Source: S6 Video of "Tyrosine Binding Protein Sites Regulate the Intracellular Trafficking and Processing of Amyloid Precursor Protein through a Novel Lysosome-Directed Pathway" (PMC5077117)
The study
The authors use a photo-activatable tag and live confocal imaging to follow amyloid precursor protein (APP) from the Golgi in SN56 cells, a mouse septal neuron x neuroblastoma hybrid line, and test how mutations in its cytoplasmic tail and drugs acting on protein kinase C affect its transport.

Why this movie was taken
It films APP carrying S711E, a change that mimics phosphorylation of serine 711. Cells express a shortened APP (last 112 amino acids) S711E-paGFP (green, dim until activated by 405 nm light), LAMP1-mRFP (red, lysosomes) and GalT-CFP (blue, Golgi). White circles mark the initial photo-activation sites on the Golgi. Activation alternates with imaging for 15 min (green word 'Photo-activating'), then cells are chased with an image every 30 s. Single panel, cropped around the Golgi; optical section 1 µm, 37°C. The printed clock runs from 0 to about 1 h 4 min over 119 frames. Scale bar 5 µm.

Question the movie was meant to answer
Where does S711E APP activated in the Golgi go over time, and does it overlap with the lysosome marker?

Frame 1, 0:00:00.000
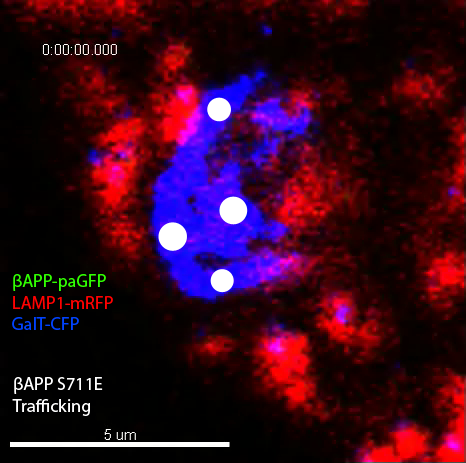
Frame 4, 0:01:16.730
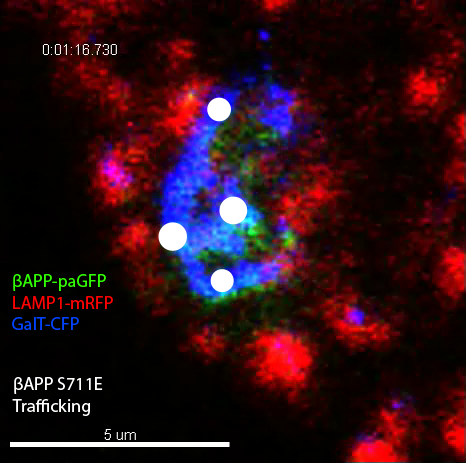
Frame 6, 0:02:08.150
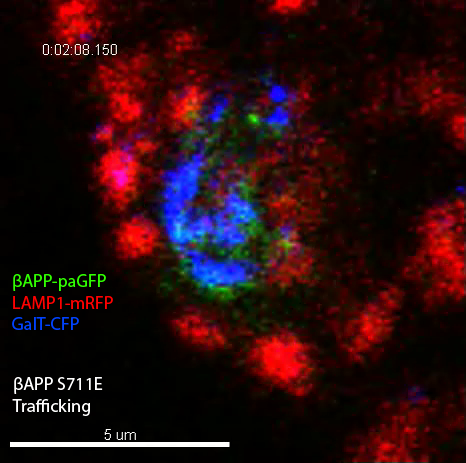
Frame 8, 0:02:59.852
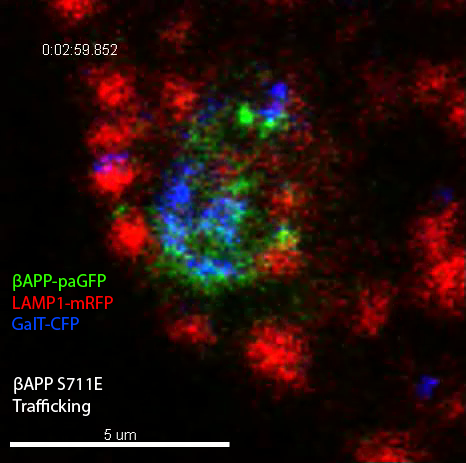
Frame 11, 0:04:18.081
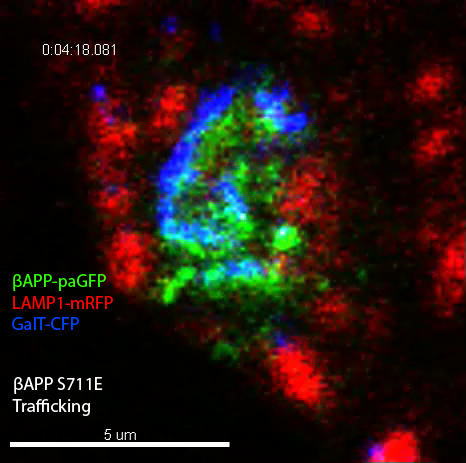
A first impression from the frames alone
GalT and APP become complementary in a pattern that follows the activation light, so some 'GalT-poor' APP membrane may be Golgi with bleached CFP. Seen: all four activation circles lie on the main arc and central mass, and none lies on the opposite short arm. By 9:28–9:54 GalT is strong only at that arm, while the rest of the former ribbon is filled with APP and has little GalT. During the chase, at 32:26–40:01, GalT is visible again along the old arc and later persists at its lower part, while the arm's patch disappears. Known: 405 nm light can excite and bleach CFP while it activates paGFP. Inference: activation light may have written APP-positive, GalT-negative territory, and GalT may have partly recovered there once activation ended. This challenges the reading of GalT-poor membrane as trans-Golgi network. It would also mean the arm exchanges membrane proteins poorly with the main ribbon. Focal shifts are the main alternative and certainly contribute.

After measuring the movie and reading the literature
Activation light may bleach the Golgi marker
In this one cell the cyan Golgi marker faded about ten-fold on the stretch that carried the activation spots but not visibly on a stretch without them, and one unlit neighbouring Golgi in another movie did not fade, so the violet activation light is the likeliest but unproven cause.

The decisive test, GalT-CFP with and without 405 light or with z-stacks, is not in the released movies and could not be run. What follows is seen in one S711E cell, with mixed support from others.

Seen: all four initial spots sit on the main arc and central mass, none on the short arm. From frame 11 to 26 CFP on the arc falls from 247 to 26 display units while the arm stays near 250. Over frames 16-26 the arc loses about 86% of its CFP but 36% of its green APP, and its green rim remains visible. Focus alone is a poor account of that interval, although there are large focus jumps elsewhere and the arm is display-clipped.

The best available control is a single neighbouring cell in S1 (wild-type APP). Its Golgi has no spots, is scanned by the same light, and goes from 128 to 137 while the activated Golgi falls from 227 to 77. That points to the 405 nm spots, which Methods give as full-power 25 mW light in every cycle. But the activated S1 Golgi falls a further three-fold in the chase, without 405 light, so something else also acts.

Other movies weaken any general claim. In S2 the spotted arms fall more than the site-free fragment, but both fall and focus changes. In S7 a site-free stretch stays bright but a site-free outlier fades. In S5 the site-free part fades early and a site-bearing part does not. S4 is unreadable. Clear support is thus 1 of 5 movies.

Complementarity is not there: the arm holds APP nearly as strongly as the arc, and correlation is -0.06 to 0.26. CFP becomes patchy; APP does not avoid GalT.

The reappearance is real in the pixels: moving with the arc, CFP rises from 26 at frame 33 to 60-65 at 45-51 and 87-95 at 64-67, while GFP falls. Whether it is recovery or focus is untested. S2's arc also rises in the chase (97 to 235) as a fragment falls (250 to 70), but tilt could do this. Poor exchange between arm and ribbon is inference only.

The paper's text read, Fig 1, 5, 6 and S1 Fig do not discuss CFP loss, nor did I find the trans-Golgi reading that the finding challenges; its measures do not use CFP. Fig 7-8 were not opened. The nearest opened paper, PMC4237969, uses the same protocol and corrects only for GFP bleaching in the passages returned. Marker bleaching is an expected artefact, and the lesson is modest: in this movie, GalT-negative late in activation does not mean non-Golgi.

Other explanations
1. Focus or tilt as main cause of the arc's loss: about 15%. For: abrupt jumps at 10-11, 15-16, 28-29, 52-64, 68; red also drops. Against: green rim kept and smooth CFP loss over frames 16-26. For the reappearance focus is the stronger rival: it jumps at frame 64, though CFP was already rising at 36-51 with the arm in view.
2. Imaging bleach at 458 nm: about 4%. The one S1 neighbour does not fade and the arm persists, but the arm is clipped.
3. Real departure of GalT from the arc, or arc membrane being trans-Golgi network: about 4%. The arc was GalT-rich at frame 1 and GalT-positive again later. The hollow interior was not tested.
4. CFP quenched by FRET to activated paGFP: about 2%. GalT's tag is luminal and APP's cytosolic (established knowledge), and the arm carries similar GFP with bright CFP.
5. Reversible CFP dark state as a source of the recovery: about 5%. PMC3072413 reports only a 10-15% CFP rise after YFP-wavelength light.
6. Colour bleed-through: not a main cause. At frame 1 the arm has B 187, G 5; at frame 28 arc membrane has G 95, B 9.

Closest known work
PMC4237969 (opened at passages) is the nearest: same group, cells, markers and protocol, 0.1-0.2 square µm spots with repeated 25 mW 405 nm. It corrects for GFP bleaching; the passages returned report no CFP bleaching. Left as new: only a semi-quantitative note that GalT-CFP fades unevenly in one cell of this assay.
PMC4058077 (opened at passages): FRAP of GalT-YFP and GPP130-GFP tests Golgi ribbon continuity; same logic of exchange after bleaching, but deliberate and in mouse fibroblasts.
PMC3072413 (opened at passages): CFP imaged with a 405 nm laser, so that line excites CFP; not about Golgi or activation spots.
PMC9303681 (search result only): APP and BACE1 segregation in the Golgi; different method.
PMC3153906 (search result only): excess photoconversion light can bleach the highlighted protein.
None of these opened passages describes GalT-CFP loss in this assay; the search was limited to six queries.

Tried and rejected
Anticorrelation of APP and GalT: not found. Fixed boxes after frame 36: rejected because the cell moves; replaced by hand-moved boxes. Frames 1-5 as a start ratio: rejected for saturation. S4 total blue: rejected, background changes. S5 after about frame 14: Golgi leaves the boxes; earlier S5 frames count against the reading. S2 lower-left fragment as proof of retention during activation: withdrawn, because it was not in view before about frame 23 (35-72, then 251). S2 exchange reading: total blue jumps 405 to 1246 between frames 20 and 24 and rises to 1528 by 119, so total is constant only for frames 36-95 and tilt could mimic exchange.

